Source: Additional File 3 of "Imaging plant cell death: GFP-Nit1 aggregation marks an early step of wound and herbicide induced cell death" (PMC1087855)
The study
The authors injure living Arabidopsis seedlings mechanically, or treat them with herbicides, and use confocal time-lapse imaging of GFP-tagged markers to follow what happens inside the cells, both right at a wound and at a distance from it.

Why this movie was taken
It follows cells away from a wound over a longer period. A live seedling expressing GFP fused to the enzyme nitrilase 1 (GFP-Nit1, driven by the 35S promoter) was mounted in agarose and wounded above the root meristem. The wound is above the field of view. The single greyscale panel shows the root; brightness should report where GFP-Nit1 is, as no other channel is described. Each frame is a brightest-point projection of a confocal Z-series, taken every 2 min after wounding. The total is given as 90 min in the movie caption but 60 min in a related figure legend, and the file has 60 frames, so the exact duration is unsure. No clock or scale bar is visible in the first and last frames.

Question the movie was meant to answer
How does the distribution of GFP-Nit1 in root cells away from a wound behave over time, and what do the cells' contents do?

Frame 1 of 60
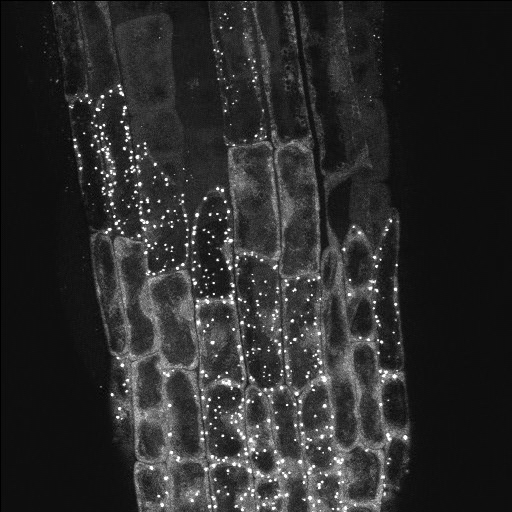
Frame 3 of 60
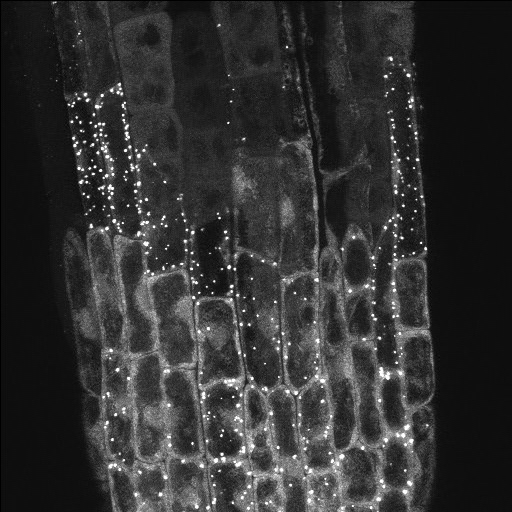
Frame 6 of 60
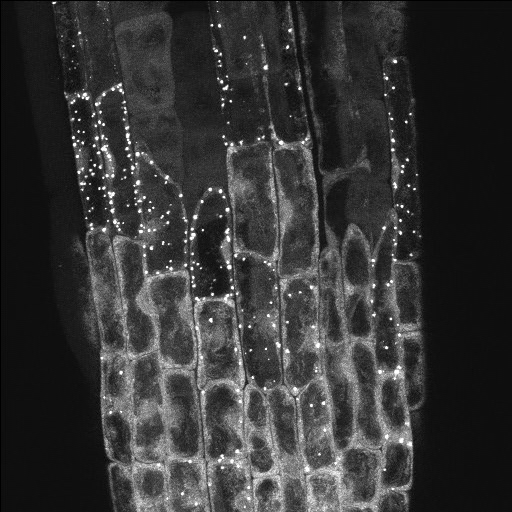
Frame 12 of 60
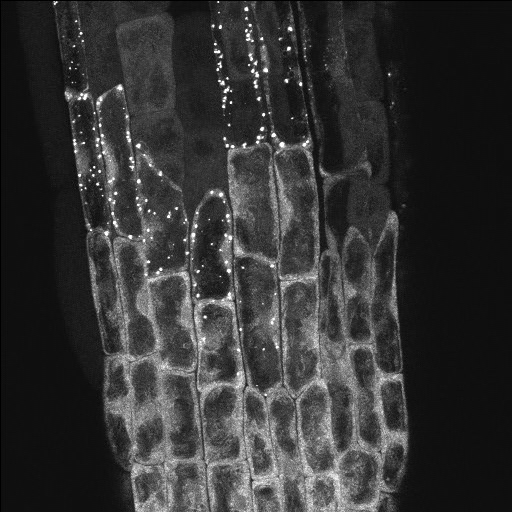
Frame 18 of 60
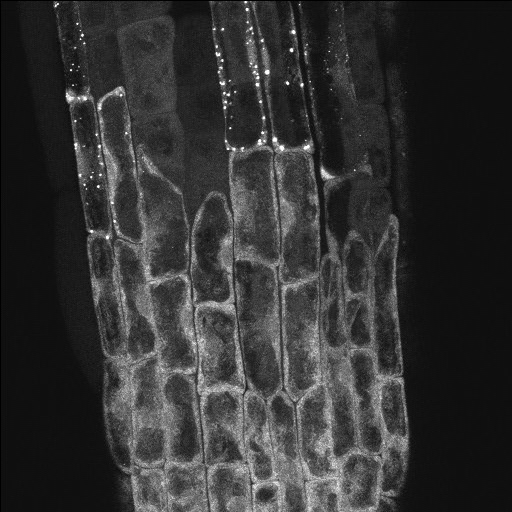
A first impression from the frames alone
Puncta become fewer and coarser before they vanish. Seen: around frames 1-3 these cells hold many small puncta. By frames 9-11 the midline cell holds only a few, and the survivors look clearly larger and brighter, some paired. All are gone by frame 14, when the cytosol is smooth. Simple shrinkage of every aggregate would not produce larger survivors. Inference: aggregates may fuse, or large ones may grow at the expense of small ones, while the total aggregated pool falls, as in a condensate or reversible polymer near its solubility limit. This differs from the earlier note on growth in the long pair because it happens inside a cell that is recovering. Early depth changes and selective visibility of the brightest puncta are the main alternatives.

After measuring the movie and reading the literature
Do enzyme clumps swell before they dissolve?
As root cells recover from a distant wound their bright enzyme clumps vanish, and in one of the four neighbouring cells measured the last clumps look larger than those a few frames earlier, but no single clump was securely followed from small to large, so true growth is unproven.

GFP-Nit1, normally diffuse, gathers into bright granules when a root is wounded. Away from the wound the granules later vanish, which the paper reports and illustrates with this root (Fig 2C). The question was whether granules coarsen before they go.

The strongest evidence I first relied on does not hold. The isolated punctum in the open face of the midline cell moves 7.3 px between frames 5 and 6, further than any other step, while its signal jumps nearly fourfold. It may be a different punctum, a merger, or one punctum caught twice. From frame 6, where identity is secure, it grows from 10-12 px to 19 px, shrinks to 6 and is gone at frame 13, but it does not double by the rule used for all tracks. Of the three midline tracks that do, two lie on a wall shared with the dome cell and one on a side wall.

What is seen is this. Puncta fall in number and vanish in all three named cells. In one of them, the midline cell, puncta at frames 8-9 are wider and about twice as bright as at frames 4-5, and this persists without the doubtful punctum. The long cell beside it does not change, and the right and dome cells change too little over those frames to count. In the lower meristem about 110 puncta per frame fall to 4.5 with no enlargement, and none of 15 tracks doubles.

Selection explains much. In all four cells the late survivors are no larger than the same number of the brightest early puncta; in the long cell they are dimmer. Depth also matters: the upper part of the root shifts at frame 3, although the central cells are fairly stable, and stack steps were coarse.

The proposed mechanism is untested. Loss in the midline cell comes mainly at frames 1-4 and enlargement at 5-9, when summed signal rises before falling. That is not what fusion or ripening in a shrinking pool predicts, but depth change may distort the sum. Two-minute sampling, clipping and projection prevent a direct test.

The other movies opened show no reversal and so cannot repeat it. The paper calls aggregate size relatively constant, which most puncta here obey. The nearest opened result is yeast prion foci that grow, become fewer and disappear. What is left as new is a possible late enlargement in one cell of one root, and I score it low.

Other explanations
(a) True enlargement of a minority before dissolving, about 0.25. For: midline shift, side-wall track. Against: identity break, wall position, matched-brightest test.
(b) Depth change: the upper long pair has structural correlation 0.49 from f2 to f3 and recovers over about f4-8; the central block stays at 0.87 or higher. Makes f3-5 an unsafe baseline. Methods give typical 1.5 um steps. About 0.3 as a large contributor to the midline shift.
(c) Overlap in projection or movement between slices: likely for two-lobed shapes (f6, f10) and wall puncta.
(d) Fusion, about 0.1: none followed; the f5-f6 jump to a two-lobed spot would fit fusion, but equally a different punctum or a double exposure.
(e) Ripening with a shrinking pool, about 0.05-0.1: summed signal rose while count was roughly steady; background also rose, 77 -> 85 from f4 to f8.
(f) Saturation: 2-6 clipped pixels in the best punctum; censored fits reduce but do not remove it.

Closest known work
PMC1087855 (source, opened): same movie; disappearance known, size stated relatively constant.
PMC3377701 (opened, abstract and discussion passages): nearest for order of events; yeast Sup35-GFP foci 'increase in size, then decrease in number, and finally disappear' during prion curing. Differs in organism, cause and time scale, and there size rises before number falls, whereas here most of the loss comes first.
PMC7568574 (opened, passages): yeast aggregates grow and are inferred to fuse during starvation, and shrink in recovery. Differs: here any enlargement would fall in recovery.
PMC6637149 (opened, passages): plant nitrilases form filaments in vitro; no such dynamics in passages seen.
PMC5258727 (opened, passages): cites the aggregation only.
PMC4894968, PMC4011332: abstracts only.
Left as new: only a possible late enlargement of wound-induced GFP-Nit1 puncta in one recovering root cell.

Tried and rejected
Withdrawn from my first version: that one isolated punctum was followed doubling from f3 to f9 (identity break). Simple area and aperture signal picked up cytoplasmic texture at f15-18, replaced by censored fits with limits. Pair-displacement test for duplicates from stack drift: 0.45 close pairs per spot at f1 vs 0.31-0.33 later, no dominant direction, undecided. Radial profile run failed after f9. Other-movie size measures: S1 signal 894 -> 996 while count rises 233 -> 340; S2 flat; S8 upper percentile rises 1074 -> 2033 in wound-site cells, unexplained. S4-S7 use other markers and were not opened.

